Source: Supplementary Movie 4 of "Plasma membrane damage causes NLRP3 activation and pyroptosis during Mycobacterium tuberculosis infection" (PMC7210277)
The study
The authors infect human monocytes and macrophages with M. tuberculosis (Mtb) and use live single-cell imaging and electron microscopy to study inflammasome activation, cell death and membrane damage.

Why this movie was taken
It follows individual cells and bacteria over a long infection. The cells are THP-1 cells (human monocytic line, differentiated into macrophages with PMA) infected with Mtb H37Rv; no inhibitor is mentioned. Green is ASC-GFP, an inflammasome adaptor protein; a compact bright speck of it marks an assembled inflammasome. Blue is Mtb-BFP, the bacteria. Magenta is DRAQ7, a DNA dye in the medium that cannot enter cells with an intact membrane and is used to report cell death. A faint grey layer appears to be transmitted light, but this is not stated. Single panel, confocal time-lapse; the printed clock (h:m) runs from 00:00 to 13:03. Scale bar 20 µm.

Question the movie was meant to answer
What happens to the macrophages and to the bacteria during infection, and where are the bacteria over time?

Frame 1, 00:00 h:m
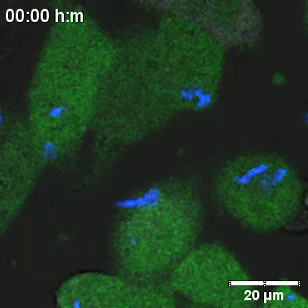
These are THP-1 macrophages carrying *M. tuberculosis*. Macrophages engulf the bacilli into phagosomes, but Mtb can damage that membrane with its ESX-1 secretion system and lipids such as PDIM. In other work, membrane damage and the resulting potassium efflux trigger NLRP3, which makes ASC polymerise into a single speck that activates caspase-1. Caspase-1 cleaves gasdermin D, whose pores open the plasma membrane, causing pyroptosis and IL-1β release. The movie can show whether bacterial contact or growth leads to a speck, whether DRAQ7 then enters, and where the bacteria end up, since a dead macrophage may stop restraining them.

At the start, the inflammasome is unassembled: ASC-GFP is spread through each cell, with no speck. No nucleus stains with DRAQ7, so the plasma membranes still exclude the dye. Most macrophages already have bacteria over or beside them, in clusters up to about 10 µm or more, longer than a single bacillus of 2–4 µm, so these are probably aggregates or cords. One cord projects past the edge of the central rounded cell and may be only partly engulfed or attached outside. A single optical plane cannot settle that, nor whether the other bacteria are in phagosomes or cytosol. So bacterial presence alone has not yet triggered ASC assembly here.

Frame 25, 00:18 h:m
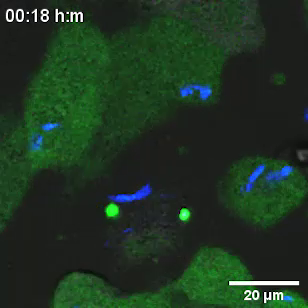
The central macrophage has assembled its inflammasome. Its ASC-GFP stayed diffuse through 00:15, then by 00:18 the protein had condensed into two bright specks and the rest of the cell was almost emptied of signal. A switch within about three minutes fits nucleated, prion-like polymerisation, in which a small ASC seed recruits the remaining soluble pool. Some ASC-GFP may also have leaked out through membrane pores.

Usually a cell forms one speck, so two may mean two nucleation sites or two overlapping cells. Their 3–4 µm apparent width is probably inflated by saturation. One speck lies beside the large cord, consistent with local membrane damage as the trigger, but the other lies well away from it.

No nucleus is clearly DRAQ7-positive, so assembly precedes detectable dye entry here. Neighbouring macrophages with bacteria over them keep diffuse ASC, so bacterial contact alone does not set the timing.

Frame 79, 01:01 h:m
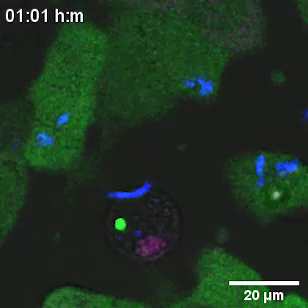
The central macrophage has lost its membrane barrier, completing a sequence that fits pyroptosis: DRAQ7 stains its nucleus faintly at 00:20 and clearly by 00:21, only about three to five minutes after the ASC specks appeared at 00:17. Caspase-1-cleaved gasdermin D pores probably admitted the dye, though direct membrane damage by Mtb could contribute, and this movie cannot separate them. DRAQ7 brightens until about 00:45; the cell then changes little to 01:01, persisting as a rounded, granular corpse about 20 µm across with a small stained nucleus.

The two specks draw together from about 27 to 18 µm apart between 00:17 and 00:20, as the dying cell contracts, and only one remains from 00:21. The other may have left the focal plane, been released or merged, so two stable nucleation sites now look less certain.

The long cord stays on the corpse's rim, at the same length of about 14 µm, as expected for a bacterium that divides about once a day. Living neighbours keep shifting and reorienting their bacteria, while their ASC stays diffuse. The whitish spot in the right-hand macrophage is probably a refractile particle or vacuole, since its ASC pool is not depleted.

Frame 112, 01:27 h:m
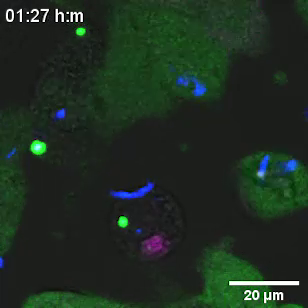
A second macrophage, the elongated one on the left, has now assembled its inflammasome. Its ASC-GFP was diffuse through 01:22; one speck stands out at 01:24, a second by 01:26, and by 01:27 the soluble pool is almost gone with the two specks about 35 µm apart, near opposite ends. No DRAQ7-stained nucleus is visible yet, so dye entry again lags behind assembly. Its bacteria had been over it since the start with no obvious growth, so a sudden event, perhaps rupture of a phagosome, probably set the timing.

The first, larger speck formed against the lower bacterial cluster, which is still distinct at 01:24 but not from 01:26. It may be hidden by the speck or have moved out of plane. The speck's pale centre does not decide this, because the first cell's specks, which had no bacteria over them, looked pale too and the signal is saturated. The other speck has no visible bacteria nearby. A repeated pair makes two nucleation sites more plausible than I last suggested, although overlapping cells remain possible.

The first corpse keeps its compact speck and rim cord. In the right-hand macrophage, the whitish particle travels up to the bacteria while ASC stays diffuse, supporting a moving vesicle or refractile particle.

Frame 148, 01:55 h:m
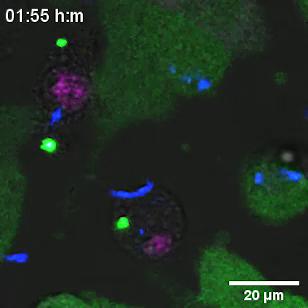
The second macrophage has now lost its membrane barrier. Its nucleus still excluded DRAQ7 at 01:32, stained faintly by 01:33, then brightened through 01:55 as dye bound the patchy chromatin. Entry therefore lagged the first ASC speck by about nine minutes, longer than the three to five minutes in the first cell but in the same order, again consistent with gasdermin D pores, though not proof of them. The cell drew in just as its barrier failed, bringing the specks from about 35 to 30 µm apart, mostly between 01:32 and 01:35. A single stained nucleus lies between them, favouring two assembly sites in one cell over two overlapping cells.

Its bacterial cluster stays beside the nucleus without clear growth, retained on the corpse. Mtb does not swim, so living macrophages probably carry the bacteria that move, including a clump now projecting past the left-hand cell's edge. The right-hand macrophage has drawn in its upper margin, leaving the whitish particle outside its ASC-filled area, yet its ASC remains diffuse and DRAQ7 is excluded: movement without inflammasome activation.

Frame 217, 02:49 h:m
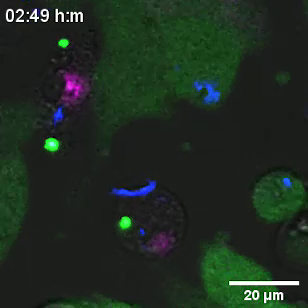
The surviving macrophages keep moving and rearranging their bacteria, and none assembles a new inflammasome or admits DRAQ7. The right-hand macrophage gradually rounds up into a smooth disc about 15 µm across. Its ASC stays diffuse, so this is probably loss of spreading or partial detachment rather than pyroptosis. One of its bacterial clumps fades in and out, as expected if it shifts through the focal plane, so its absence now does not show killing.

The pale particle crosses this cell and ends up among granules in a rounded, nearly ASC-free body beneath it. That body could be a membrane bleb or a neighbouring low-expressing cell, so my earlier vesicle reading is less secure.

In the upper macrophage, scattered bacteria draw together into one branched cluster near the advancing margin, too quickly for growth and probably by host transport. The left-hand cell's clump leaves the field.

In the second corpse, the nucleus shrinks from about 11 to 8–9 µm, suggesting chromatin condensation after lysis. Both corpses retain their specks and bacteria.

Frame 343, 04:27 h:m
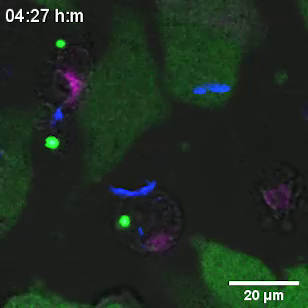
The right-hand macrophage has died without showing an ASC speck, unlike the first two deaths. Its ASC stayed diffuse while it remained rounded and shifted its bacteria about. From 04:01 a hazy ASC-filled bulge swells about 10 µm beyond the now granular cell body and shrinks back by 04:08, as a large bleb would when the cortex weakens. The pool then drains evenly over about ten minutes from 04:10, and DRAQ7 enters a compact, irregular nucleus about 7 µm across from about 04:18, clearly by 04:23. Soluble ASC probably leaked through a ruptured membrane, which would fit inflammasome-independent necrosis, perhaps from direct membrane damage by Mtb; late lysis of an already dying cell is also possible, since its chromatin looks compact as soon as it stains. An out-of-focus speck cannot be excluded, but none shows in any frame as the pool falls. Its bacteria left the plane by 04:02, so their fate is unknown. My earlier benign reading of its rounding is now doubtful; it may have been an early sign of dying.

Above, a gap opens between two living macrophages. The right one, with diffuse ASC, gathers its branched bacteria into a compact bar, probably by cytoskeletal transport and reorientation. The earlier corpses keep their specks and bacteria.

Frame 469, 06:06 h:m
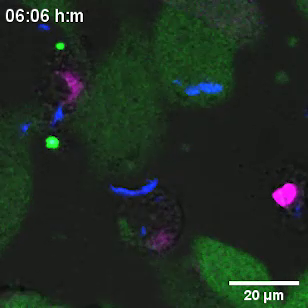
The macrophage that died without a visible ASC speck now shows a nuclear state distinct from the other two corpses. Its DRAQ7 signal climbs from faint to intense over about an hour and becomes smooth, while the nucleus keeps much the same width of about 6–7 µm, so its chromatin had probably compacted before or as the membrane failed. Soluble ASC had already gone by 04:27, so dye access was probably not limiting; growing DNA accessibility may explain the slow rise. Still no speck appears, supporting another death route. Bacteria reappear beside this nucleus, so at least some remain with the corpse.

In the first corpse, the long-stable speck elongates by 05:50 and by 06:06 is only a faint ASC patch. The unchanged cord and granules argue against a general focus shift; the speck probably moved out of plane or broke apart.

Bacteria move around the second corpse's edge, probably carried by living neighbours. The upper macrophage keeps its bacterial bar with diffuse ASC, so a large load can still be tolerated.

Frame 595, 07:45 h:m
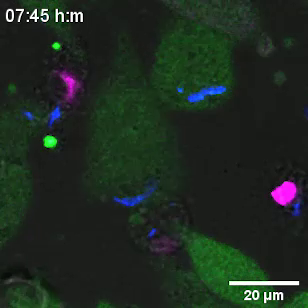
A living macrophage is moving onto the bacteria left by the first pyroptotic cell, so the corpse may now be a source for infecting another host. The macrophage polarises, drawing its rear into a tail while its front advances about 8 µm, and by 07:45 its margin overlaps the cord. The cord bends from 06:22, then one end dims under that margin, probably tilted out of plane by pulling or early engulfment. Its length stays near 13–14 µm, so it is being displaced rather than growing. A single plane cannot show whether it is internalised or merely touched.

The corpse shifts a few micrometres away and deforms, probably pushed by this contact, while another macrophage extends its tip to its opposite side. Clearance signals from the dead cell may attract both, but that is a guess.

The advancing macrophage keeps diffuse ASC and excludes DRAQ7, so contact has not yet activated it. The upper macrophage also survives, its bacterial bar turning and narrowing, probably through reorientation.

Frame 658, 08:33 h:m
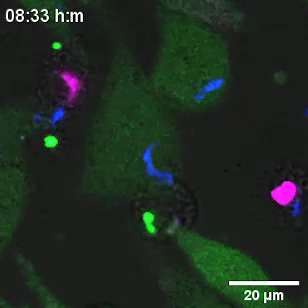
The living macrophage is now drawing the long cord away from the pyroptotic corpse, strengthening the case for uptake by a new host. The cord stays at the cell's front until about 08:17, then one end swings inward within roughly eight minutes; by 08:33 its tip lies well inside the ASC-filled area while the other end still meets the corpse. This is too fast for growth, so actin-driven engulfment and pulling probably move it. The small gain in visible length fits tilting back into plane. One plane still cannot prove full enclosure. The macrophage keeps diffuse ASC and excludes DRAQ7, so handling the cord has not yet triggered it.

The corpse's ASC reappears as two joined specks, flickering in and out before lingering, so the earlier speck was mostly out of plane rather than dispersed. As the specks shift, its stained nucleus and small bacterium leave view, suggesting the corpse is being rolled, probably by its neighbours. Polymerised ASC thus outlasts the cell by eight hours.

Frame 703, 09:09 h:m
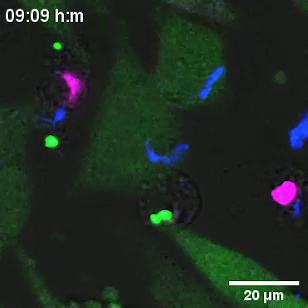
The living macrophage has detached the cord from the pyroptotic corpse, completing a visible transfer of bacteria from dead cell to new host. The corpse-side end held on until about 08:52, then swung up and away, leaving the cord as a U lying clear of the corpse by 09:09. Its length barely changes, so actin-driven pulling probably bends it. The outer end still reaches or slightly passes the macrophage's visible margin, so engulfment may be incomplete. ASC stays diffuse and DRAQ7 excluded. Two small ASC-bright particles appear only briefly, one over this cell and one beside it, probably drifting debris rather than inflammasomes.

The corpse's joined specks turn by roughly a right angle before 08:52 and then settle, supporting rolling as its neighbour pulled.

At the right edge, a large bacterial clump appears after 09:03; a host too low in ASC-GFP to see may carry it, or it may be drifting. Rounded ASC-filled bodies at the lower edge could be blebs from a stressed cell.

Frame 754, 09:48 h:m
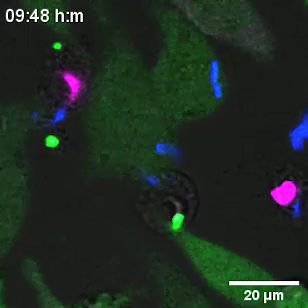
The living macrophage keeps handling the cord, whose two arms separate, rejoin and separate again. The base of the U fades by about 09:27 while both arms remain, reappears at 09:34–09:37 as the arms meet in a V, then is lost again by 09:40. That return favours folding or tilting through the focal plane over an early break, although the cord could have snapped afterwards. By 09:48 the outer arm has tipped inward at the macrophage's margin, and the other lies about 10 µm away at the corpse's rim. Actin-driven pulling could do this. My claim of completed transfer was too firm: some bacteria again touch the corpse, and enclosure is unproven.

The corpse's joined specks swing from side to side to nearly upright between 09:15 and 09:36, then settle, as though neighbours again rolled it.

The macrophage's ASC stays diffuse and DRAQ7 excluded, so even this mechanical handling has not triggered it. The upper macrophage spreads downward against it and rotates its rigid bacterial bar without lengthening it. A weakly ASC-expressing cell advances above. The rounded bodies at the lower edge become a granular patch without DRAQ7 staining, leaving that cell's state uncertain.

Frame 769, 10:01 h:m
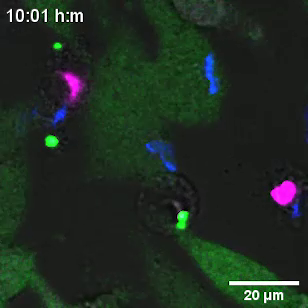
The living macrophage still has the cord at its margin, and the two pieces now look like one folded bacterial structure rather than a broken one. The piece at the corpse's rim shifts sideways after 09:55 and lifts clear, and by 10:01 it joins the other through a continuous hooked stretch. That favours tilting out of plane over snapping, though two pieces brought together would look similar. Pulling by the macrophage's actin cortex probably drives this, but the cord's lower end still reaches past the cell's visible edge, so enclosure remains unproven.

The large clump at the right edge stays put through 09:59, then moves several micrometres and almost leaves the field within about two minutes. So abrupt a move suits loosely attached bacteria, although a fast host could carry them.

The weakly ASC-expressing cell above retracts its tip, while the upper macrophage extends downward and shifts its bar about 2 µm inward without lengthening it. No new speck or DRAQ7 entry appears, so these hosts still tolerate their bacteria.

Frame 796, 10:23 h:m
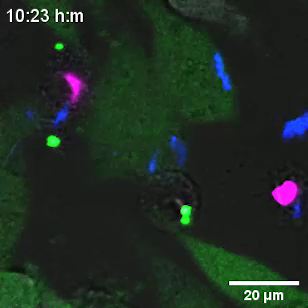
The macrophage handling the cord turns it over at the corpse's rim. The lower arm swings about 5 µm across by 10:07 while the upper arm crosses the opposite way, and from 10:12 they stand apart with a gap between them. The hook joining them at 10:01 was therefore brief: folding through the focal plane still fits, but two linked or separate pieces are equally possible. So quick a turn suggests cortical pulling by the host, and with both arms at its margin, uptake still looks incomplete.

The upper macrophage pushes its lower corner outward about 4 µm, probably by actin-driven protrusion, and carries its bar some 3 µm with it. The bar keeps its length, supporting transport rather than growth.

The large clump swings into view at 10:07, withdraws by 10:12 and returns by 10:23 while the nearby corpse stays still. This back-and-forth favours tethered bacteria or a moving, unlabelled host over free drift.

No new speck or DRAQ7 entry appears.

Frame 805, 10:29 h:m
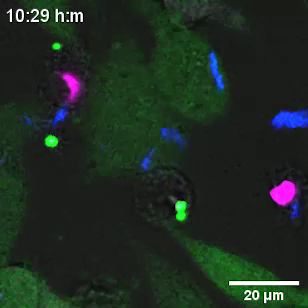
The upper macrophage withdraws the corner it had just pushed out, so that protrusion was exploratory rather than the start of sustained spreading. The pointed lower edge is still there at 10:24, but by 10:26 it has become a smooth, rounded margin that then pulls back a few micrometres. This speed fits loss of adhesion followed by actomyosin contraction. The bacterial bar follows inward by about 1 µm at an unchanged length, so it is again being carried with the cell edge.

The macrophage handling the cord tips the upper arm from steep to oblique, and moves it farther from the corpse. The lower arm stays at the corpse's rim. Faint ASC-GFP between and around the arms suggests a thin part of the cell reaches them, but enclosure remains unproven.

The large clump turns nearly horizontal and advances 2–3 µm without breaking up, more steadily than before; an unseen host could be moving it.

ASC stays diffuse in the visible living cells and their nuclei exclude DRAQ7, so neither retraction nor cord handling has triggered detectable inflammasome assembly.

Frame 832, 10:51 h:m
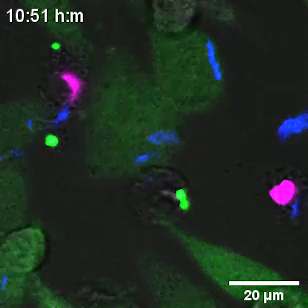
The macrophage handling the cord is drawing both arms into itself, so uptake now looks more advanced. Between 10:29 and about 10:43 the arms turn until they lie nearly parallel to the corpse's rim. The upper one moves about 3 µm inward, and by 10:51 both overlap the ASC-filled area. Actin-driven pulling probably does this, although one plane still cannot prove enclosure. After 10:46 the corpse's joined specks tilt and shift about 3 µm, probably as neighbours push or pull the corpse.

The upper macrophage keeps retracting and carries its bar back about 3 µm at unchanged length.

The rounded, ASC-bright macrophage at the lower left, which has pushed in and out of view since about 10:00, advances again, its lobe about 12 µm wide moving some 7 µm between 10:45 and 10:51; bacteria are visible farther back. A pressure-driven bleb could move this fast, but the repeated advances and retreats fit active protrusion at least as well. Earlier deaths make this cell worth watching, but its ASC has no speck and no nucleus there stains with DRAQ7.

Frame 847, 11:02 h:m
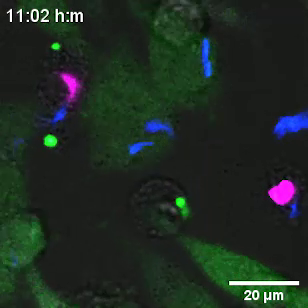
The macrophage has now parted from the pyroptotic corpse and taken the cord's arms with it, the strongest evidence so far for transfer from dead cell to new host. Contact holds until about 10:57; then its lower margin withdraws 2–3 µm while the corpse shifts a similar distance away, opening a gap. Both arms travel about 3 µm with the margin, within ASC-filled cytoplasm, so they are probably engulfed or firmly held, although the upper arm's outer end still lies near the cell edge. The corpse, its specks tilting, moves onto the tip of the elongated macrophage below, which may be pulling it.

The upper macrophage continues retracting, drawing its bar inward about 2 µm and turning it upright.

In the lower-left cell, bacteria move about 7 µm into the advancing lobe. That favours whole-cytoplasm movement over a bleb.

ASC stays diffuse in these living cells, and DRAQ7 remains excluded.

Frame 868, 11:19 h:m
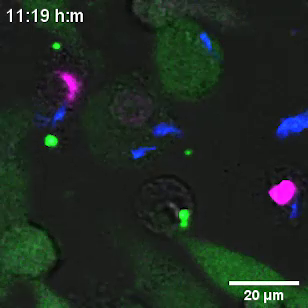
The macrophage that took over the cord is now dying, so the same bacteria appear to have outlasted a second host. Its ASC-GFP is still diffuse at 11:10, starts to fall at 11:11 and is about half gone by 11:19. DRAQ7 builds up in its nucleus over the same minutes, becoming clear by 11:19; the nucleus is about 11 µm across and not yet condensed. Both cord arms stay with the remnant.

The route is uncertain, but the kinetics favour leakage. In the two pyroptotic cells nearly all diffuse ASC vanished into large specks within about five minutes, before the nucleus clearly stained; here ASC drains slowly as dye enters, as expected of a membrane failing directly, perhaps through Mtb damage. A small ASC speck does appear by 11:10, but it lies about 5 µm beyond the visible margin, reaches full brightness before the pool begins to fall, and then neither grows nor moves. That fits settled debris better than assembly in this cell, though polymerisation in an unseen thin edge remains possible. The long tolerance of the cord I described has ended.

The upper macrophage rounds up and separates from its dying neighbour. Its bar shortens, probably tilting out of plane, while ASC stays diffuse and DRAQ7 excluded.

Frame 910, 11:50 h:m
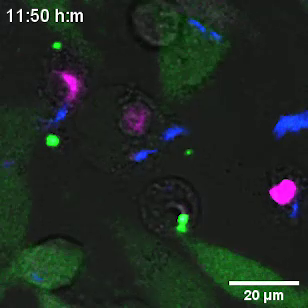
The macrophage that took over the cord has completed its lysis, and its nucleus is condensing. ASC-GFP keeps draining slowly, to about a quarter of its starting level by 11:30 and almost nothing by 11:45, while DRAQ7 brightens steadily and the nucleus shrinks from about 11 to 8 µm, with patchy staining as chromatin compacts. The small ASC speck neither grows nor moves, although the nucleus and upper cord arm shift 2–3 µm as the remnant deforms. Slow drainage without a growing speck further favours leakage through a ruptured membrane, though early assembly in an anchored edge remains possible. Both arms stay with the corpse, again available to neighbours.

The upper macrophage's bar returns to about 12 µm by 11:24, supporting tilt rather than loss. The cell then becomes wedge-shaped beside a weakly ASC-expressing neighbour, turning the bar along its edge.

The lower-left cell advances about 8 µm, briefly extending a thin margin, and carries bacteria within it. This active migration argues against stress; both infected cells keep diffuse ASC and exclude DRAQ7.

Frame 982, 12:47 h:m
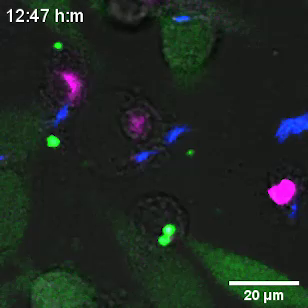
No new inflammasome assembles in the cells fully in view; the main activity is living macrophages moving among corpses that still hold their bacteria. The cord's last host keeps both arms in place without clear growth, and no macrophage has yet collected them. Its DRAQ7-stained chromatin contracts to a core about 6 µm across within a wider nuclear outline, fitting continued condensation, but stays far dimmer than the right-hand corpse's nucleus.

The first pyroptotic corpse travels about 5 µm, mostly after 12:09, off the elongated macrophage's tip and over its weakly ASC-expressing neighbour. That neighbour may be pulling it, perhaps in an attempt at clearance, but engulfment is not shown. The joined specks rock and remain intact.

The upper macrophage rounds up and its bar shortens from about 11 to 5 µm, probably by tilting, while the lower-left cell migrates and its bacteria leave the plane. Both keep diffuse ASC and exclude DRAQ7. Beside the upper macrophage, a granular cell with almost no ASC repeatedly rounds and puts out lobes. Faint DRAQ7 appears at the upper edge just above it from about 12:20 and strengthens by 12:42, possibly marking another dead cell, though whether it belongs to that granular cell is unclear. The large clump barely moves through 12:45, so it may have settled.

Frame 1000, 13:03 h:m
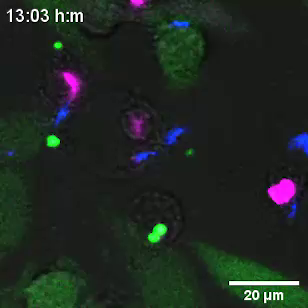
No new ASC speck forms and no visible living macrophage newly admits DRAQ7; the movie ends with infected survivors among corpses that still hold bacteria. The cord's last host keeps both arms, unclaimed and without clear growth. That fits a roughly day-long division time: over 13 hours, host death and handling moved these bacteria more visibly than growth did.

The large clump jerks about 7 µm, almost out of view, at 12:48, partly returns by 12:50 and then sways, while the nearby corpse and its bacteria stay still. My suggestion that it had settled was wrong; tethering or an unseen host fits better.

An intensely DRAQ7-stained nucleus enters at the upper edge by 12:59, where the stain was faint before, strengthening the case for another dead cell, probably moved into view; its death was not captured. The first corpse's specks shift about 3 µm while its outline moves less, suggesting further rolling. The upper macrophage remains rounded, its bar moving with it, and ASC stays diffuse.

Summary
Macrophages confine Mtb in phagosomes. In other work, damage to host membranes can make ASC polymerise, activating caspase-1 and gasdermin D pores. Here, two infected macrophages assembled ASC specks from 00:17 and 01:24, emptying their diffuse ASC within about five minutes, then admitted DRAQ7 from 00:20 and 01:33, fitting pyroptosis. A third lost its diffuse ASC over about ten minutes from 04:10 and admitted DRAQ7 from 04:18 without a visible speck, probably through another lytic route.

Bacteria stayed with these corpses without clear growth. From 07:45 a living macrophage moved onto the first corpse's cord, pulled and reoriented it, and by 11:02 had parted from the corpse with both cord arms. From 11:11 its ASC drained slowly, half by 11:19, while DRAQ7 entered in step. That favours leakage through a failing membrane, but a small speck nearby leaves its death route uncertain.

Other infected macrophages kept diffuse ASC throughout, including the upper one with its bacterial bar to 13:03. Bacterial presence alone therefore did not set the timing of death.

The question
Partly answered. Bacteria lay over or beside macrophages at 00:00. Some hosts died with ASC specks (00:17–00:21; 01:24–01:35), one without a visible speck (04:10–04:27), one by an unclear route (11:11–11:19), while others survived. Bacteria remained on corpses or moved with living cells; one cord passed from the first corpse to a new host (07:45–11:02) and remained with that host's remnant at 13:03.

The movie does not show whether bacteria were enclosed, in phagosomes or cytosol, or viable, because single planes and BFP cannot tell. Thirteen hours is too short to judge slow growth. Without inhibitors or membrane markers, cause remains inferred.

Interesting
First, a macrophage took a cord from a pyroptotic corpse and died about 3.5 hours after first overlapping it. Corpses may seed serial killing: in primary human macrophages that took up dead infected cells, death followed the last uptake by a median of 3.2 hours [PMC5319838]. Transfer is likely here; that the cord caused death is a guess from one cell. Offering macrophages corpses with live, killed or ESX-1-deficient Mtb, with actin inhibition and 3D imaging, would test both steps.

Second, both clear pyroptotic cells showed two specks, one beside bacteria, and specks persisted for over 11 hours. Separate nucleation sites are plausible, moderately sure, but ASC overexpression could cause them. Endogenously tagged ASC, fast 3D imaging and galectin-3 damage reporters would help.

Third, the way diffuse ASC disappears may mark the death route. It collapsed into specks before the nucleus clearly stained in the two pyroptotic cells, but faded without a growing speck in the other two, over about ten minutes in one and half an hour in the cord's host. Nuclear brightness is a poorer marker, since one pyroptotic nucleus ended almost as intensely stained as the speckless cell's. I am moderately sure of the timing, unsure of the cause, from four cells in one plane. Z-stacks in caspase-1 or gasdermin D knockouts, across many cells, would test it.

